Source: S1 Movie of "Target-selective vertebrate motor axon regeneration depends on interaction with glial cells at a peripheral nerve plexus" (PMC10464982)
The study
The authors use a laser to cut the motor nerves that supply the pectoral fin of larval zebrafish, then follow the axons and the fin over the next days. Each fin has two opposing muscles, the abductor and the adductor, supplied by four motor nerves.

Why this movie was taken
It is the behavioural test. The same larva, 5 days post fertilization (dpf) at the start, is filmed from above before the cut and again at 5 h, 1 day and 2 days after it. All motor nerves to the right fin were cut; the left fin was left intact as an internal control. Frames are greyscale camera images through a stereomicroscope, with no fluorescent marker shown. Single view, head at the top; later labels mark the control side (left of frame) and transected side (right of frame). Filmed at 250 frames per second and played 25 times slower. A clock in ms is printed in at least some frames and appears to time each short recording, not the days between them. No scale bar is visible in the frames seen.

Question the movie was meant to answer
How does each pectoral fin move, if at all, before nerve cutting and at each time point after it?

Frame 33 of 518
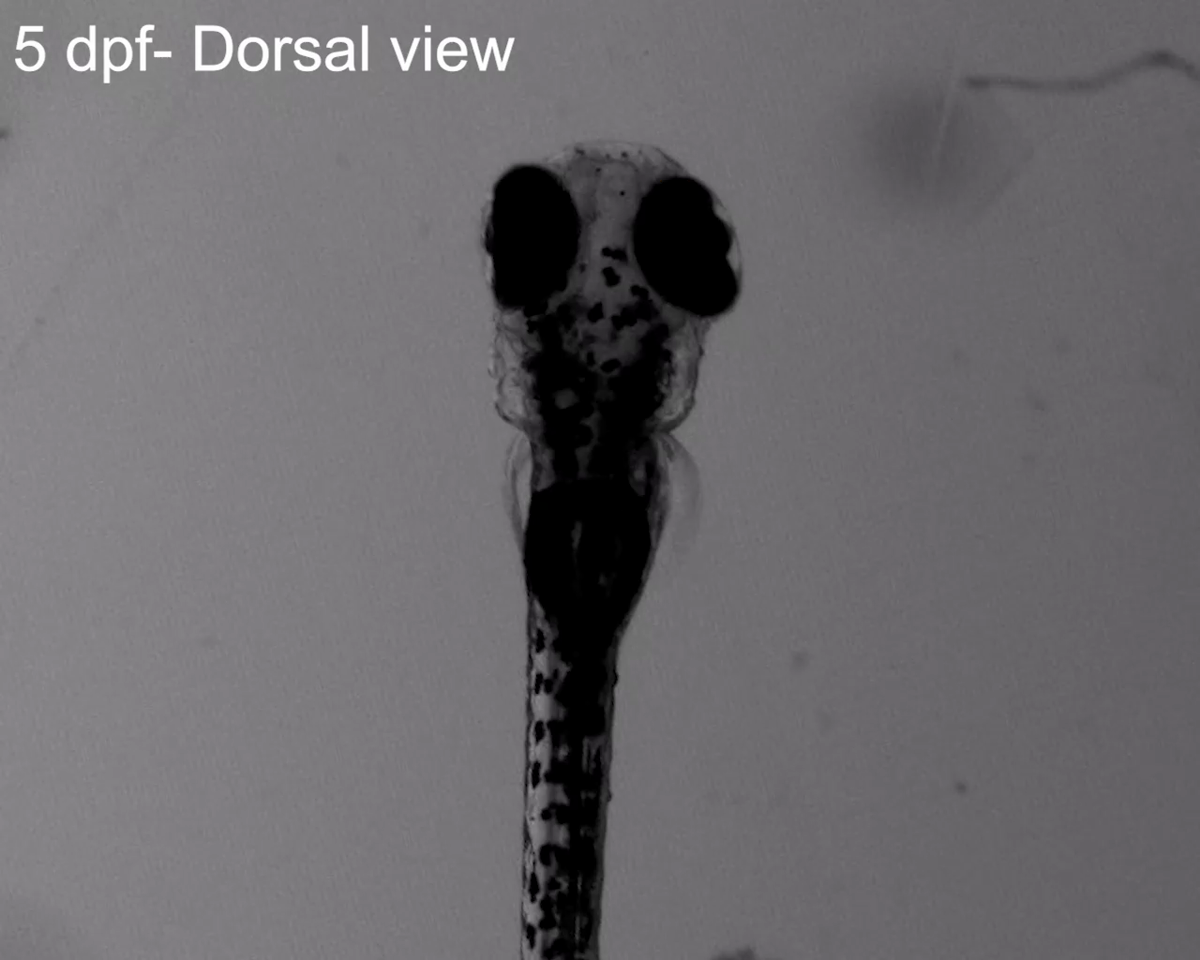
Before nerve cutting, the larva holds both pectoral fins back along the trunk just behind the head, each a thin, translucent blade flanking the dark, pigmented trunk over the swim bladder region. The right blade bows further out than the left. The animal looks a little rolled, so this need not mean a difference in muscle activity, but a bowed blade could also be the start or end of a stroke. A single view cannot tell rest from beating.

Each fin is a thin paddle carrying two opposing muscle sheets: the abductor swings it away from the body and the adductor pulls it back. Motor neurons in the anterior spinal cord and caudal hindbrain (PMC7607007) send axons through four nerves into the fin, where they release acetylcholine onto these muscles. From other work, larval zebrafish beat the two fins alternately during slow swimming and hold them tucked during fast swimming; the beating also stirs water over the skin, where most gas exchange occurs at this age (PMC4097112).

Cutting all the right nerves should disconnect both muscles from the central command while leaving the muscle itself in place. The left fin, driven by the same nervous system, shows when the larva is attempting to move. Later right-fin movement would therefore test whether working connections have returned.

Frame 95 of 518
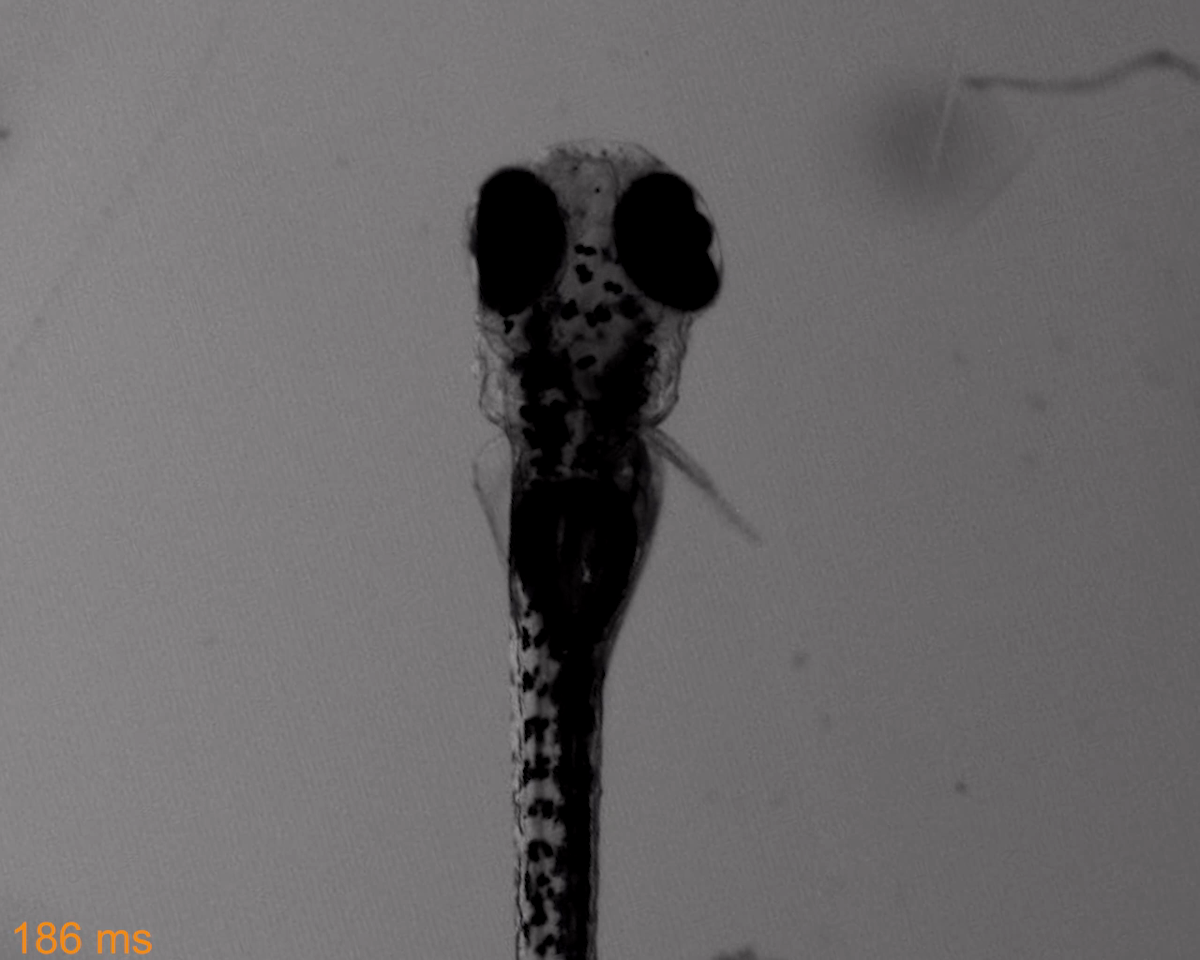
Before nerve cutting, the larva drives both pectoral fins in alternation, showing that each side has working abductor and adductor control. The right fin swings out while the left lies near the trunk. The left then swings out as the right comes back in, and now the right is out again, about 45 degrees from the body, with the left mostly retracted. Head and trunk hardly move, so this is beating by the fins almost alone. In other larvae such fin-only bouts increase when oxygen falls, which fits a role in stirring water for skin respiration (PMC4097112).

Each outstroke probably reflects a volley of motor axon firing that releases acetylcholine onto the abductor. The adductor then fires to pull the blade back, while circuits in the hindbrain and spinal cord hold the two sides out of phase. Passive recoil and water drag may also help return the fin.

The right fin's two wide swings argue against any gross weakness before the cut. They come ten camera images apart, about 40 ms or 25 beats per second at 250 images per second, close to the roughly 28 per second reported for slow swimming (PMC4097112). The printed 186 ms does not advance; read as the clip length, it would double that interval.

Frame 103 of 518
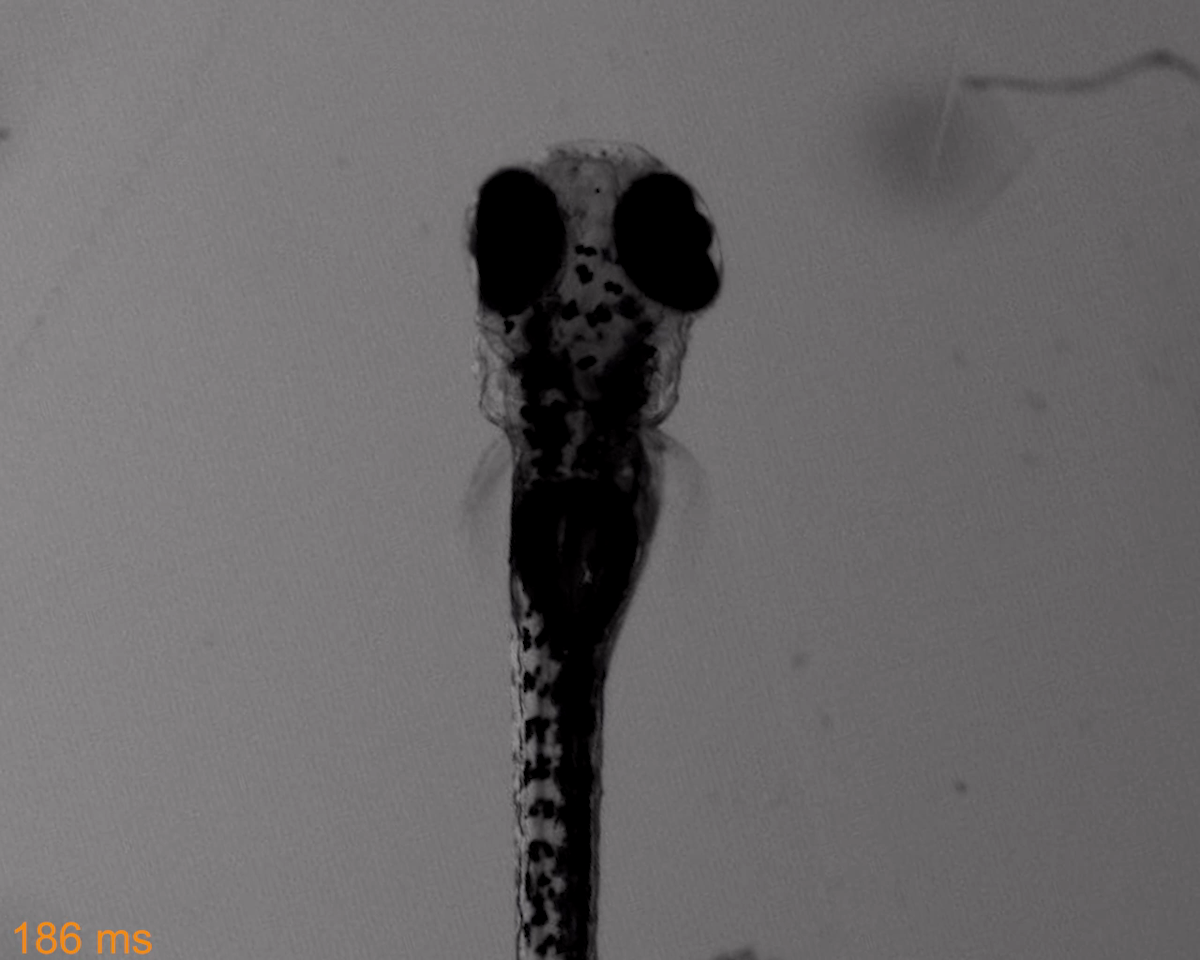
The larva is switching sides in the alternating beat: the right fin is pulled back toward the trunk while the left bows, swings out and straightens near the end of its own outstroke. The right blade begins far out and nearly straight, closes most of the angle within about 8 ms at 4 ms per camera image, then slows beside the swim bladder and begins to bow again at its base, the shape that led into its previous outstroke.

This exchange probably means that right adductor and left abductor motor neurons fire at about the same time, coordinated across the midline, although fin recoil could contribute to the right side's return. The blade is straight while closing and curved while opening. In other larvae that difference is thought to arise passively, from the tissue's mechanics, because motor neuron firing shows no matching pattern (PMC4097112).

The head and trunk hold still, so body bending is not carrying the fins. The right fin's return stroke completes the baseline for the later test: with nerves intact, it is back beside the trunk when the left is fully out.

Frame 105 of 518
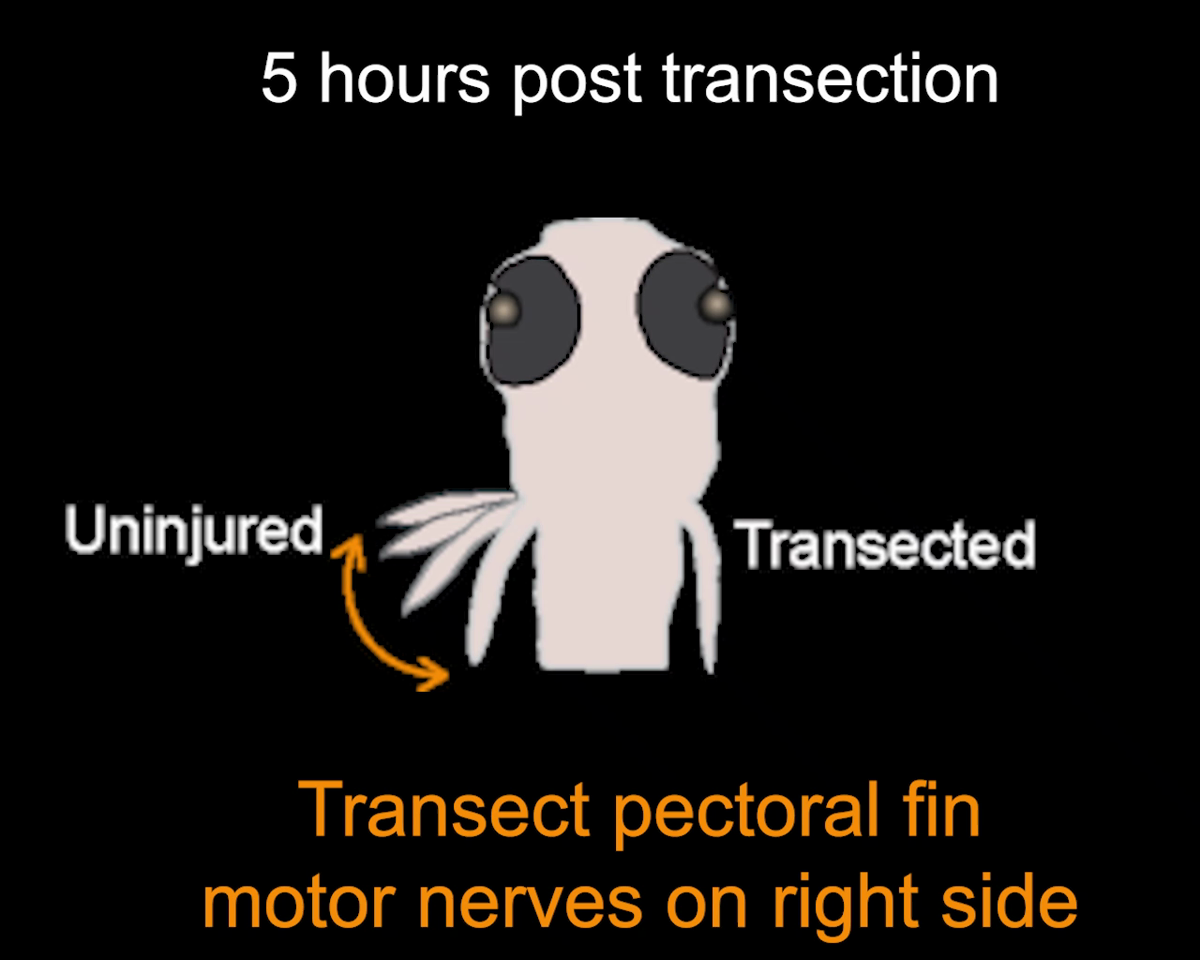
The right fin's motor nerves have now been cut and 5 hours have passed, but this card is a drawing and shows no real movement. It depicts the uninjured left fin sweeping and the transected right fin folded along the trunk, so it states what to look for and is not yet evidence of paralysis.

Underneath, the motor neuron cell bodies probably survive and still receive the swimming rhythm, but their spikes stop at the cut, so no acetylcholine release follows in the right fin muscles. In other larval zebrafish motor nerves, severed axon segments fragment within hours to about a day, and regrowth across the gap generally takes longer than 5 hours. Functional reconnection this early would therefore be surprising.

A right fin that stays folded while the left beats would fit lost motor drive, with elastic tissue holding the rest posture. Small right-fin movements could still be passive, driven by water or trunk motion.

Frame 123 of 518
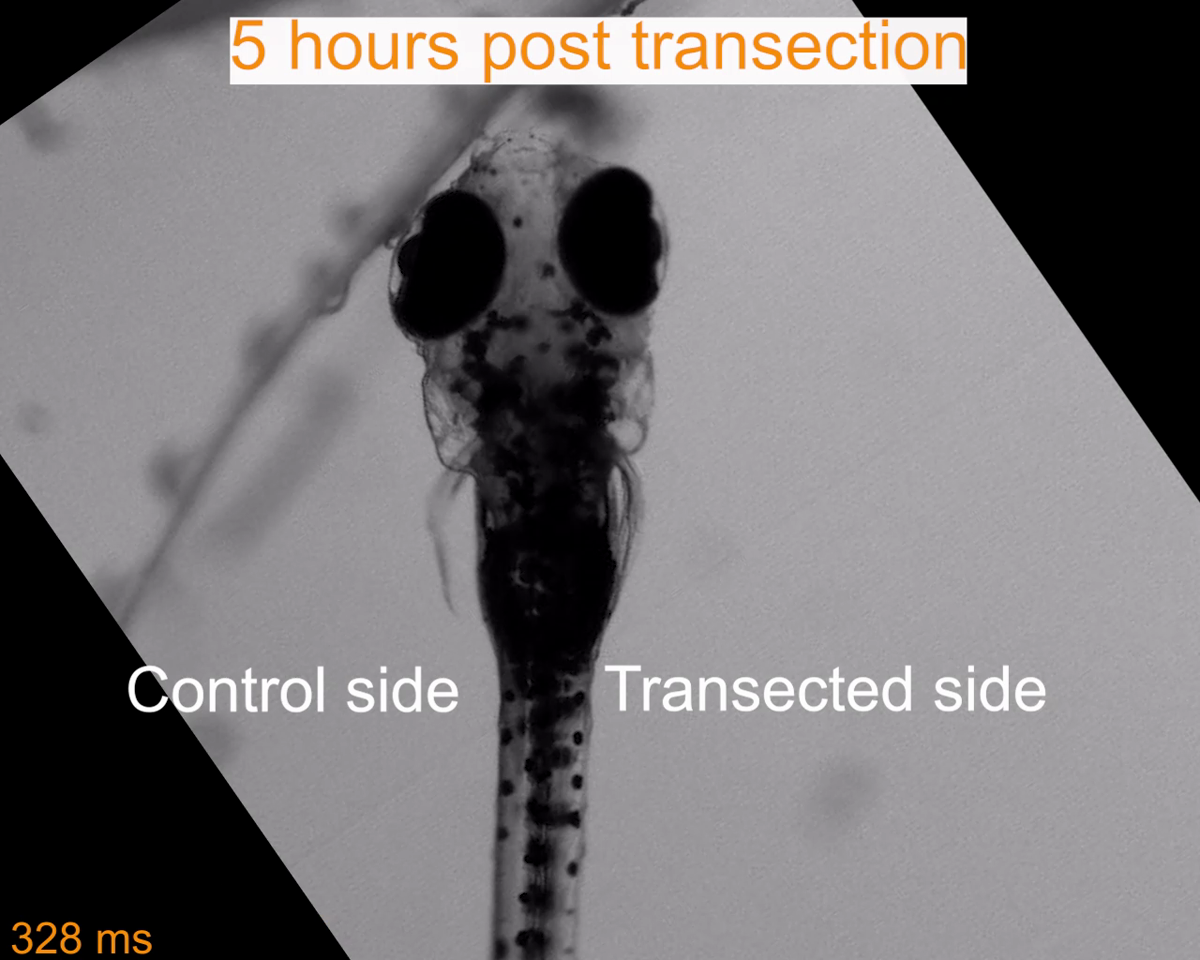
Five hours after the cut, the larva holds its two pectoral fins differently: the intact left fin stands partly open, clear of the trunk, while the transected right fin lies folded against the swim bladder region. The left posture probably means that its motor neurons are driving the abductor, or have just done so, and this would make the larva's fin-beating circuit active. The straight trunk shows no strong body bend that would push the fins passively.

The folded right fin fits muscles that receive no command, with elastic tissue setting the posture. Its severed axon segments have probably begun to break down, since cut motor axons in the trunk of other zebrafish larvae start to fragment about 2.5 to 3.5 hours after injury (PMC7957880). Even if some endings survive, spikes from the cell bodies could not reach them across the cut.

This one live frame cannot establish paralysis, because an intact right fin also folds whenever the left swings out. The test is whether the right fin stays folded through the left fin's return strokes.

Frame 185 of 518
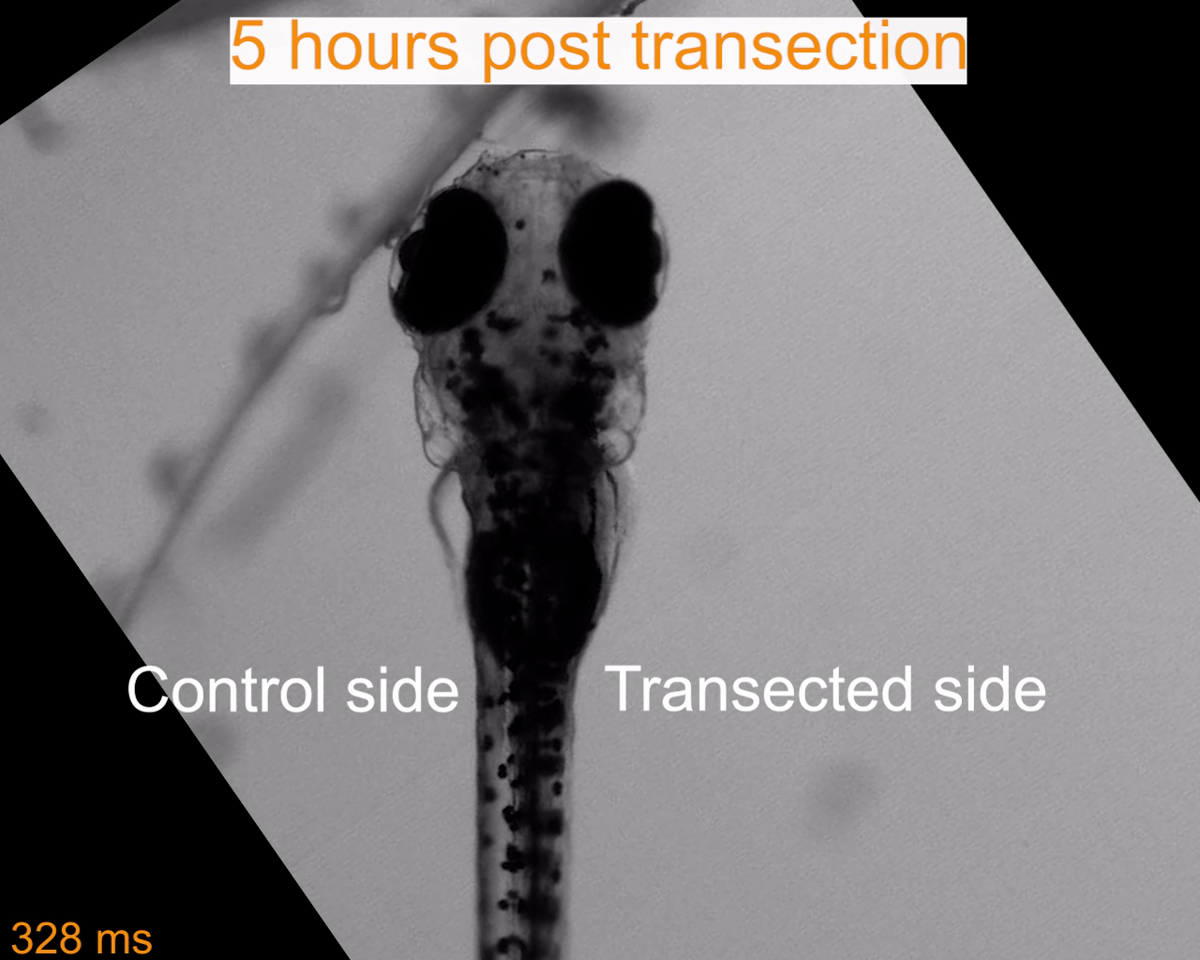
Five hours after the cut, the larva's fin-beating circuit is running, but its output reaches only the intact side. The left fin repeatedly changes between a bowed, open blade and a fainter one closer to or more in line with the trunk, while the right fin stays folded through every sampled left-fin posture, including the retracted ones when an intact partner should be swinging out. This meets the test set earlier and favours paralysis over a folded phase of alternation. A tuck commanded for fast swimming would probably hold both fins in.

Probably the right motor neurons still receive the rhythm, but their spikes stop at the cut, leaving abductor and adductor without acetylcholine and the posture to elastic tissue. Direct laser damage to the muscle could look the same; later recovery would bear on that.

The nearly straight body drifts slightly tailward and toward the control side. The right fin shifts only with it, so that movement looks passive.

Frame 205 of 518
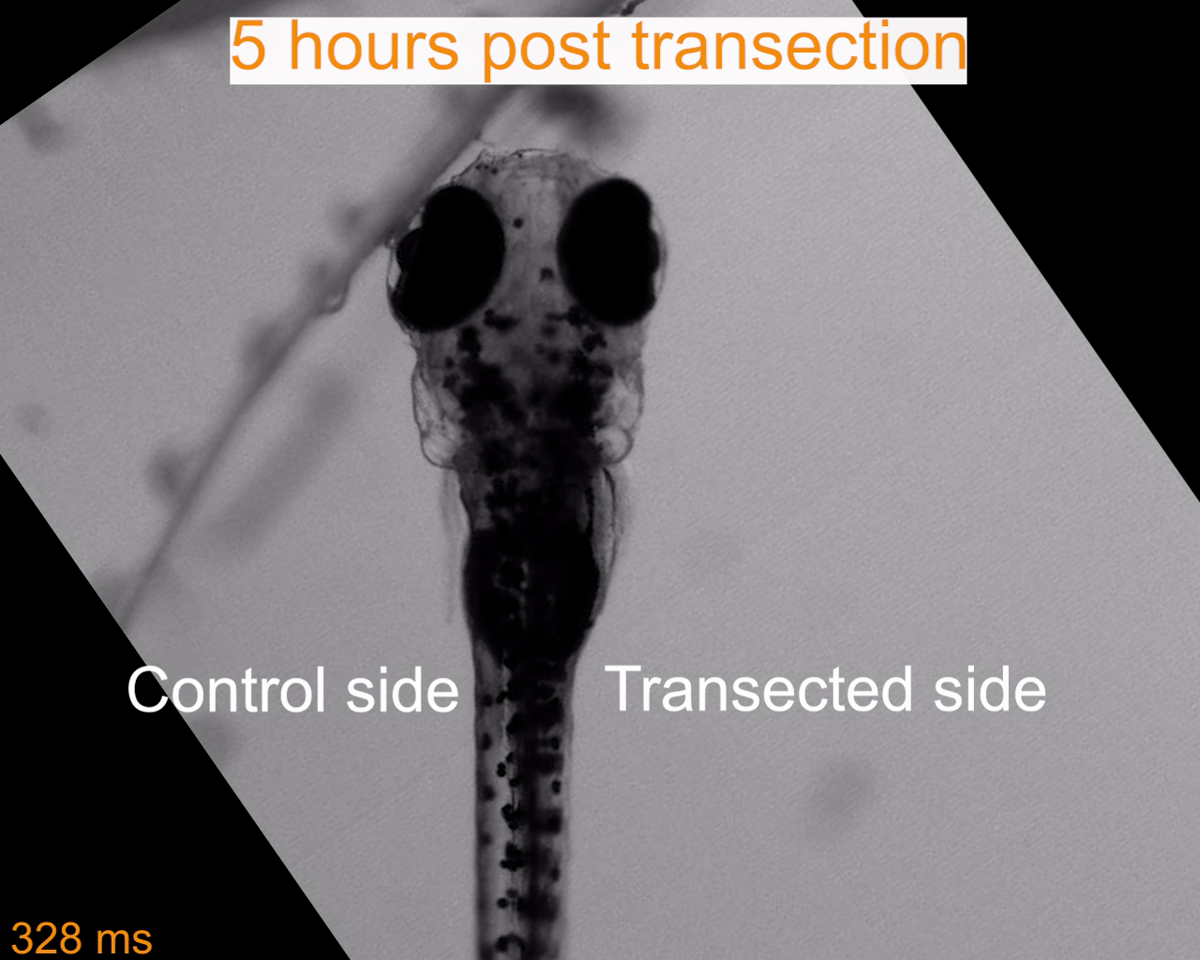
The larva's motor circuit drives one complete beat of the intact left fin, while the transected right fin stays folded against the swim bladder region. The left blade first bows near its base with its tip still by the trunk, swings out with the tip trailing, then straightens at about 70 degrees from the body, wider than its two preceding strokes, and folds back as a faint sheet. The lagging tip suggests that the abductor pulls mainly from the base while water drag bends the flexible outer fin. The adductor then probably brings it in, perhaps helped by recoil; the blade's fainter look may reflect twisting, as well as blur.

Each camera image fills two movie frames, so at 4 ms per image the beat lasts about 40 ms, split roughly equally between outstroke and return, much like the interval between right-fin strokes before the cut.

By the end both fins lie folded, whereas before the cut the right fin was out when the left was in. This strengthens the case for paralysis: alternation has become one-sided beating, with the trunk too still to move the fins.

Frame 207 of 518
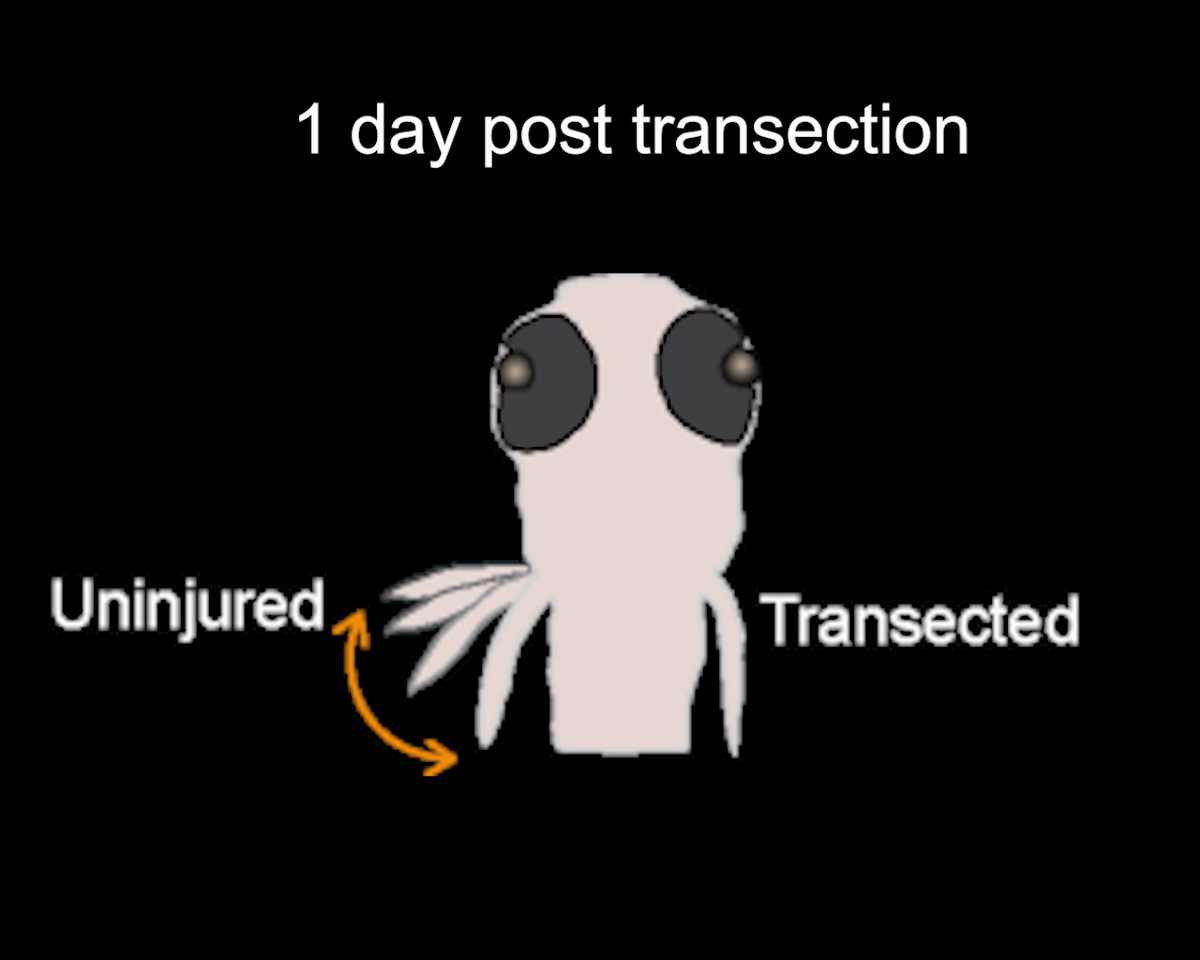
The recording jumps to 1 day after the cut, when the larva is about 6 dpf, but this card is a drawing and shows no fin movement. It depicts the left fin sweeping and the right still folded, so it states that paralysis persists without testing it. The 5-hour recording ended with both real fins folded and no new movement.

During the unseen hours, the severed axon segments in the right fin have probably fragmented, with Schwann cells and macrophages clearing the debris. The surviving stumps may already be growing back, as larval zebrafish motor axons commonly do within about a day. An axon that has crossed the gap must still find its muscle and rebuild acetylcholine release opposite the receptors before it can move the fin.

A right fin still folded at 1 day would therefore mean no effective drive, not necessarily no regrowth. Small or weak beats would suggest the first working synapses.

